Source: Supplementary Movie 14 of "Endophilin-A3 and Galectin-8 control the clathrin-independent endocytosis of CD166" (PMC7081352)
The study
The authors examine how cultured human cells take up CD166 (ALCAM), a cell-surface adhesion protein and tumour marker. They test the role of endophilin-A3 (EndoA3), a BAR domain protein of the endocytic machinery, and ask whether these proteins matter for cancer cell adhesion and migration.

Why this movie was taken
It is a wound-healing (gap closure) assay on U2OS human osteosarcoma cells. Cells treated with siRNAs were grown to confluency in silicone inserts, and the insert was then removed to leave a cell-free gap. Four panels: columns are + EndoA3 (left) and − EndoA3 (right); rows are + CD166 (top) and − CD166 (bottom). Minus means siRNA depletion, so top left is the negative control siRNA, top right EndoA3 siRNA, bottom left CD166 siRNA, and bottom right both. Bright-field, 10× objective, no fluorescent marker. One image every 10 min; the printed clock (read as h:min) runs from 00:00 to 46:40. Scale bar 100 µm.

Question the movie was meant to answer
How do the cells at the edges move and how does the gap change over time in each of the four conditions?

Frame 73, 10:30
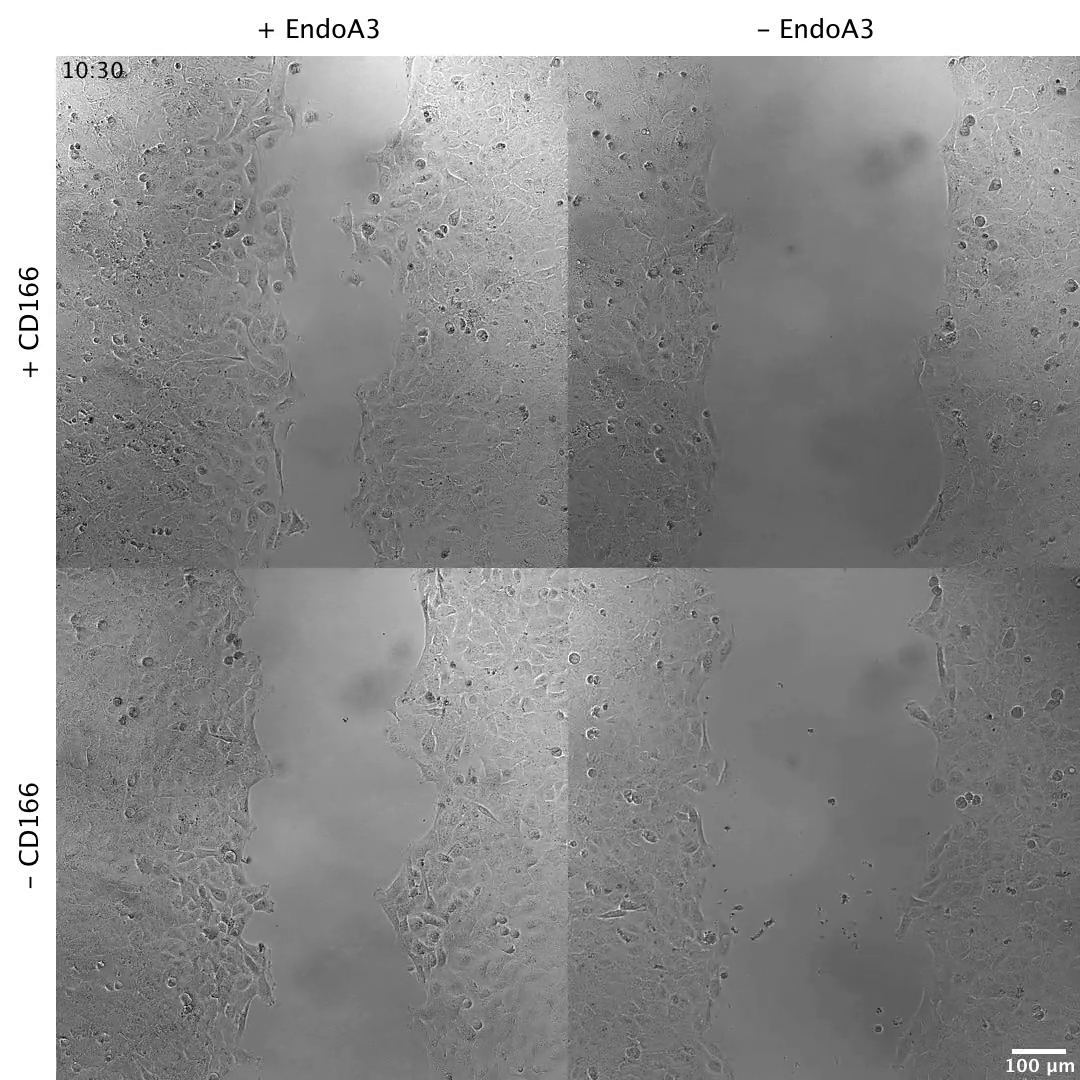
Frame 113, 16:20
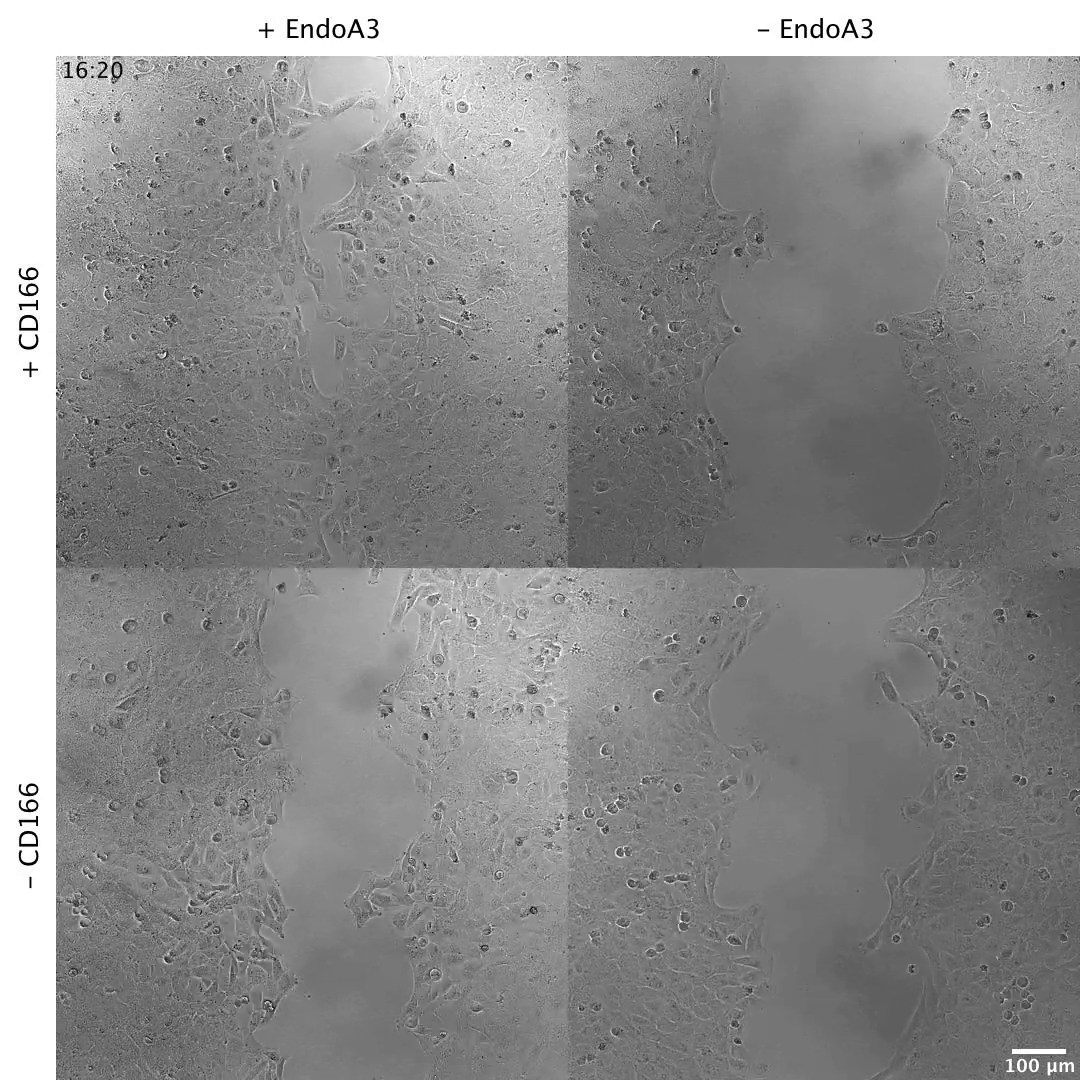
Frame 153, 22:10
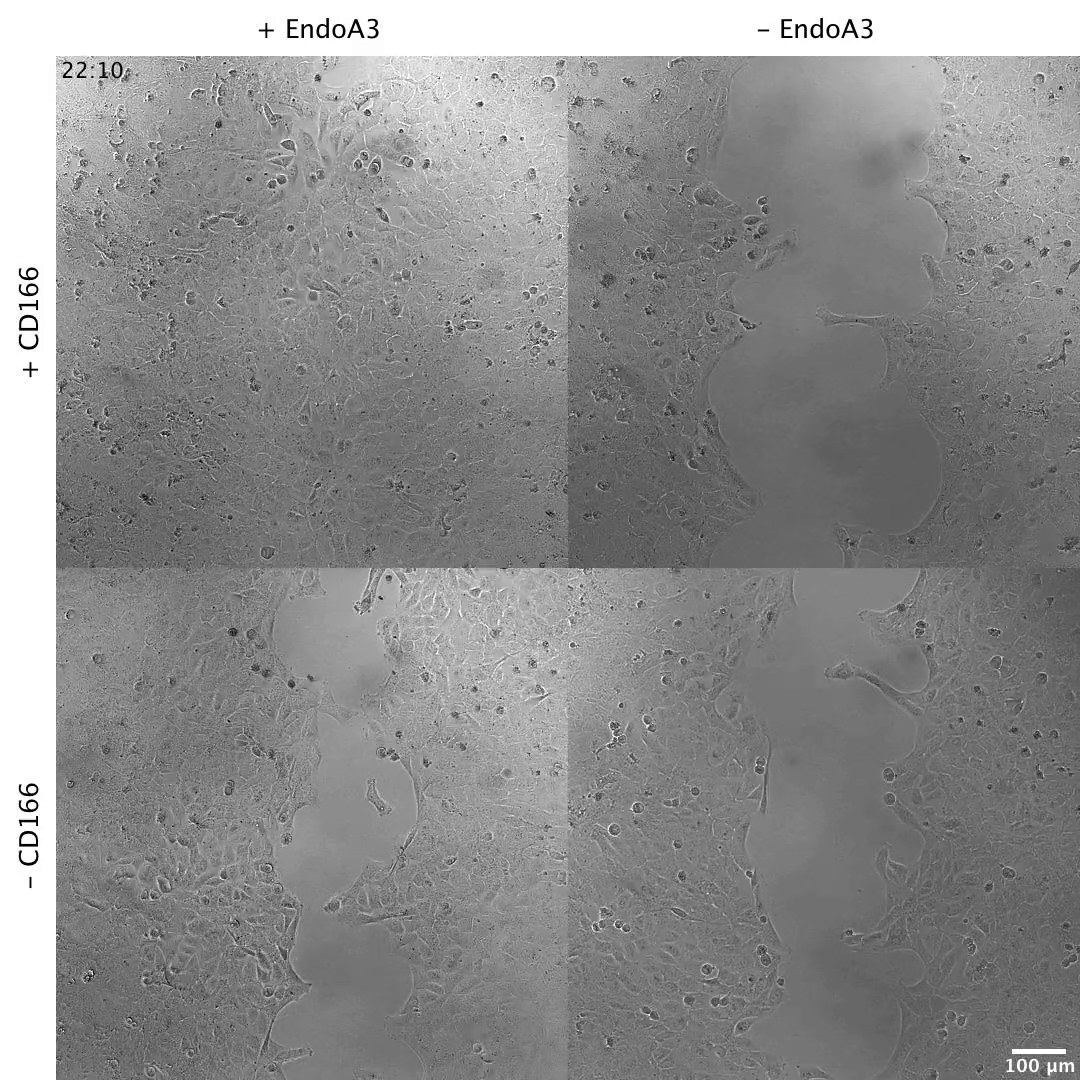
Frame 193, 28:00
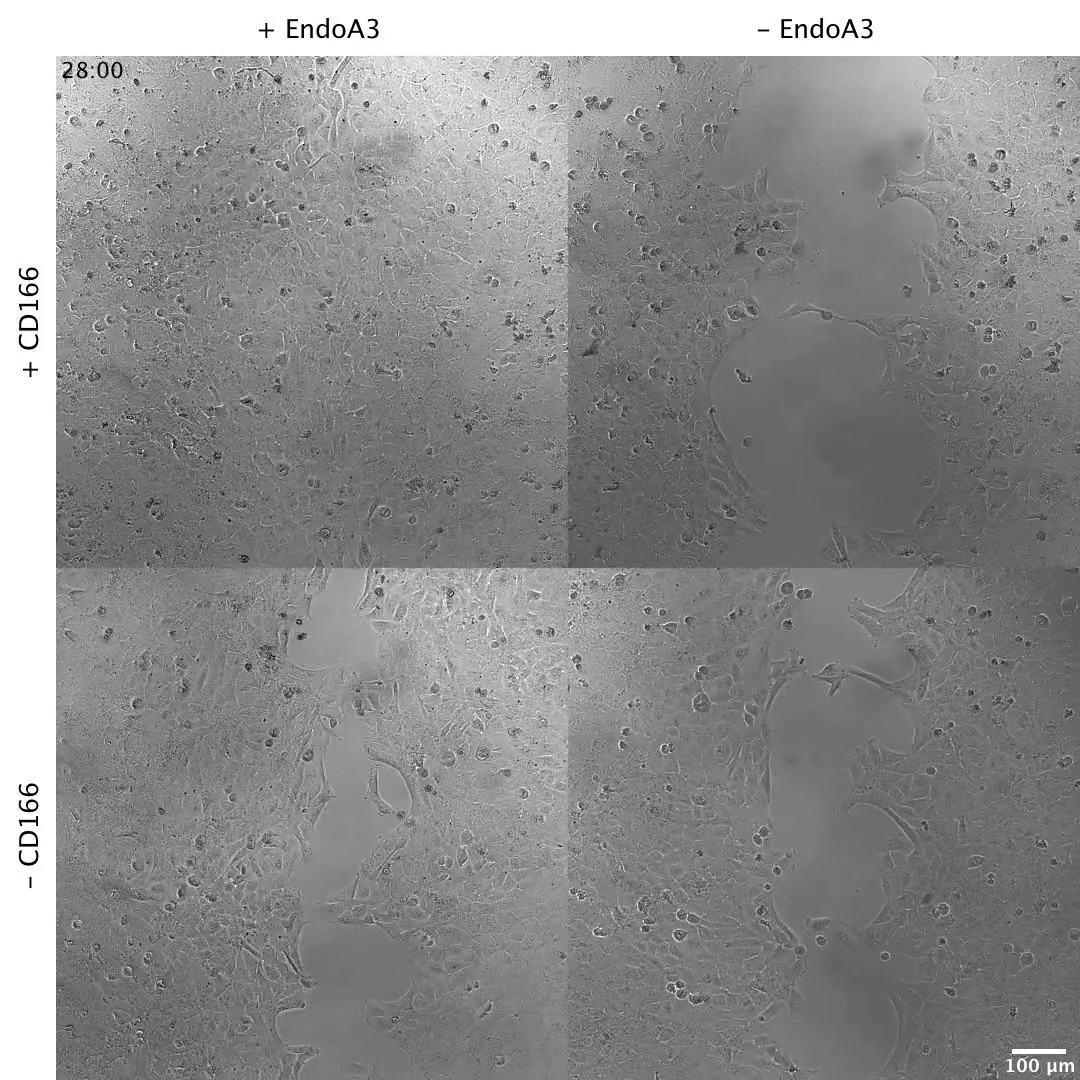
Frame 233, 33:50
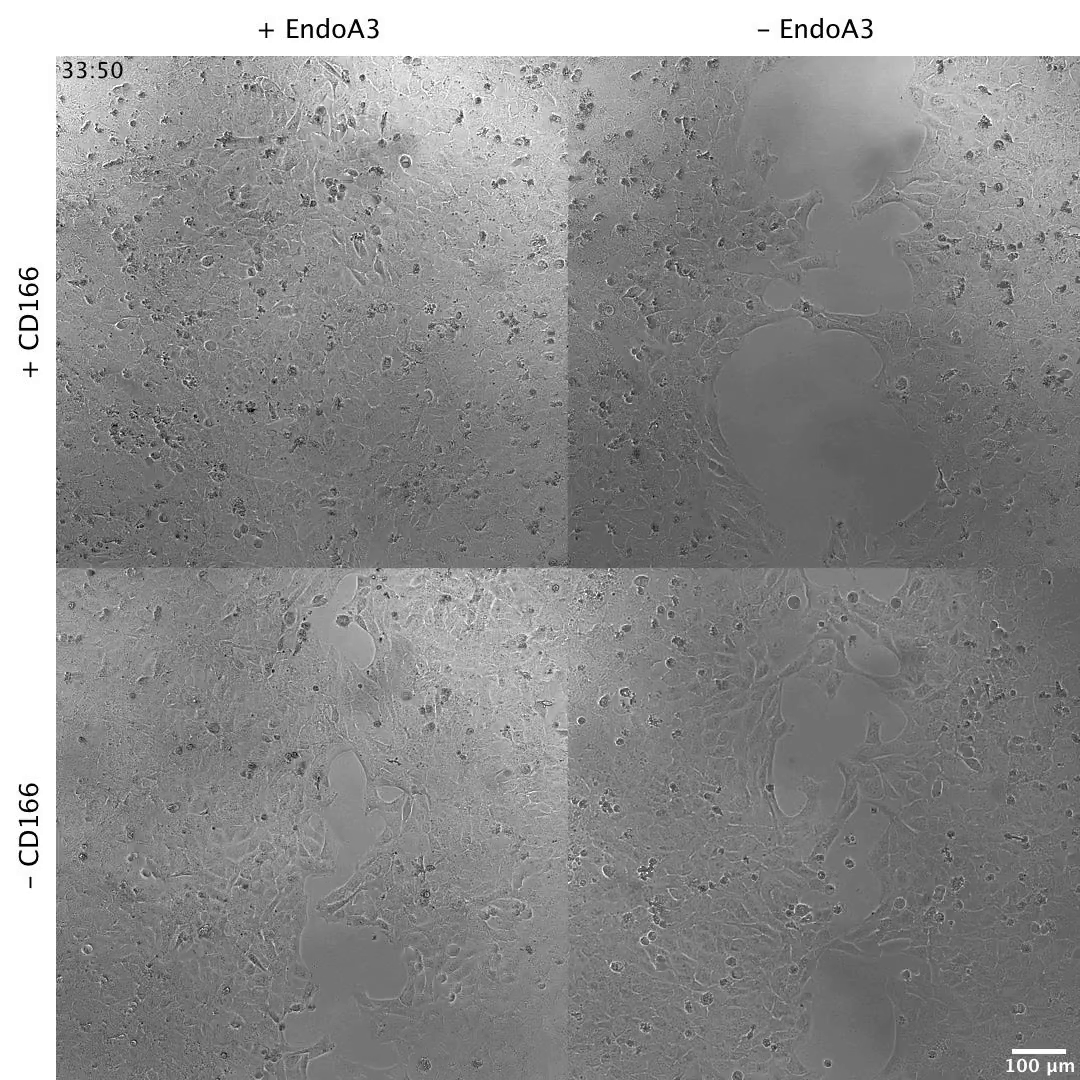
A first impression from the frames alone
Removing CD166 as well coincides with better closure than EndoA3 loss alone. Seen: the EndoA3-depleted gap has narrowed least by 10:30 and a large bay is still open at 46:40. The double-depleted sheets are already ahead at 10:30 and end nearly closed, close to the CD166-only panel. Inference: the cost of losing EndoA3 depends partly on CD166 being present, as expected if CD166 that is not cleared over-stabilises cell contacts or adhesions. Two independent defects would have added up. One field per condition, slightly different starting widths and an already ragged double-depleted margin are alternatives.

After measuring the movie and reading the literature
Removing CD166 softens the EndoA3-loss migration defect
In the one field shown per condition, bone cancer cells lacking both the uptake protein EndoA3 and the adhesion protein CD166 close a gap faster than cells lacking EndoA3 alone, and about as fast as cells lacking CD166 alone; this is the source paper's own stated and plotted result.

What is not tested comes first. The movie has one field per condition, no second U2OS movie exists, and I found no siRNA-resistant EndoA3 rescue or CD166 re-expression in the passages read. The genetic pattern is shown; the adhesion mechanism is inferred.

Cells close a gap by crawling while still holding neighbours. If EndoA3 takes the adhesion protein CD166 off the surface, losing EndoA3 should cost less when CD166 is gone. That is what the first reader saw and inferred.

In 1 movie, the double-depleted gap was relatively smaller than the EndoA3-depleted gap at 9 of 9 times after the start, at all three thresholds. The EndoA3 gap was 84% open at 10:30, 65% at 22:10 and 25% at 46:40; the double 70%, 40% and 2%; CD166 alone 60%, 29% and 0%; control closed by 22:10. Starting widths of the two EndoA3-depleted fields differ by 2%. Across 8 bands per field, 7 or 8 of 8 agreed at every time sampled; bands are not independent wells. Repeated frames affect all panels alike.

Against a full rescue: the double never nears control, and it trails CD166 alone for about the first day in 6-7 of 8 bands.

Three movies of cells without endogenous EndoA3 test specificity. In Movie 15 at 11:30, open fractions are 0.60 control, 0.64 EndoA3, 0.59 double. In Movie 16 at 09:50 the EndoA3 field is slightly slow, 0.58 against 0.50, with the double 0.52; the authors' replicate curves overlap. In Movie 17, adding EndoA3 speeds closure: 0.34 against 0.58 open at the same frame.

The paper already says all this: without CD166, EndoA3 depletion had no additional effect. Fig. 4a,b plot it with replicates, at about 430, 105, 205 and 195 µm2/min read by eye; multiplied independent defects would give about 50. Blots show both proteins lost in the double. Surface CD166 rises after EndoA3 loss in U2OS, and CD166 at junctions and adhesion between like-treated cells rise too. That answers the first reader's would-refute list.

The mechanism is weaker. Adhesion to an untreated monolayer did not rise, CD166 loss itself slows closure, a reviewer objected that rescue was incomplete, and the authors allow for junction dynamics and other cargoes. I put dependence on CD166 in U2OS at about 85% and excess adhesion as the main cause at about 50%.

Verdict: real, correctly read, fully reported; the nearest known paper is the source itself, and little is new.

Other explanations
1. Weaker EndoA3 knockdown when siRNAs are combined. For: usual hazard. Against: the blot shows EndoA3 lost in the double lane (n = 2). About 5%.
2. Field, density or margin differences. For: one field per condition, ragged right margin of the double; investigators were not blinded. Against: 2% difference in starting width, 7-8 of 8 bands agree, three experiments in the paper. About 4%.
3. A floor: CD166 loss slows cells by another route and hides the EndoA3 effect. For: CD166-only is about half of control speed. Against: the double is faster than EndoA3 alone, so there is relief, not only a floor. About 3% alone.
4. EndoA3 siRNA off-target effect. For: a pool or single use of two sequences, no U2OS rescue found. Against: no strong slowing in two EndoA3-negative SUM159 lines, added EndoA3 speeds LB33-MEL; the effect would also have to be relieved by CD166 loss. Movie 16's EndoA3 field is slightly slow, which goes a little the other way. About 3%.
5. Different growth: not measured; cannot be excluded from this movie.

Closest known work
PMC7081352 (source, opened): the same observation and interpretation. Nothing is left as new apart from an early lag of the double behind CD166-only, which its Fig. 4a also plots.
PMC12457278 (review, opened in passages): repeats that EndoA3 uptake of ALCAM reduces adhesion and promotes osteosarcoma migration; no new experiment.
PMC4164537 (opened in passages): CD166-negative pancreatic cancer cells migrate and invade more; same protein, opposite sign from CD166 loss alone here; no EndoA3.
PMC13102394 (opened in passages): same uptake route, ICAM1 as another cargo, immune synapse readout; no gap assay found in the passages searched.
PMC6538628 (not opened; abstract opening): EndoA2 and VEGFR2 in endothelial migration; other isoform and cargo.

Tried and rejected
First fixed-threshold segmentation left holes in the empty gap. A dense time series returned no output; replaced by ten time points. A first band analysis stopped with an error once the control had closed; rerun without the edge positions. In Movie 15 the segmentation fails late: it leaves 0.31 (CD166) and 0.06 (control) at the end although the gaps are visibly closed, so only early values are used. In Movie 16 flat cells at 9:50 and later are also hard to segment, and the EndoA3 field is slightly slow (0.58 against 0.50 control, 0.36 CD166, 0.52 double). This spread shows that one field can differ by such amounts with no claimed effect.

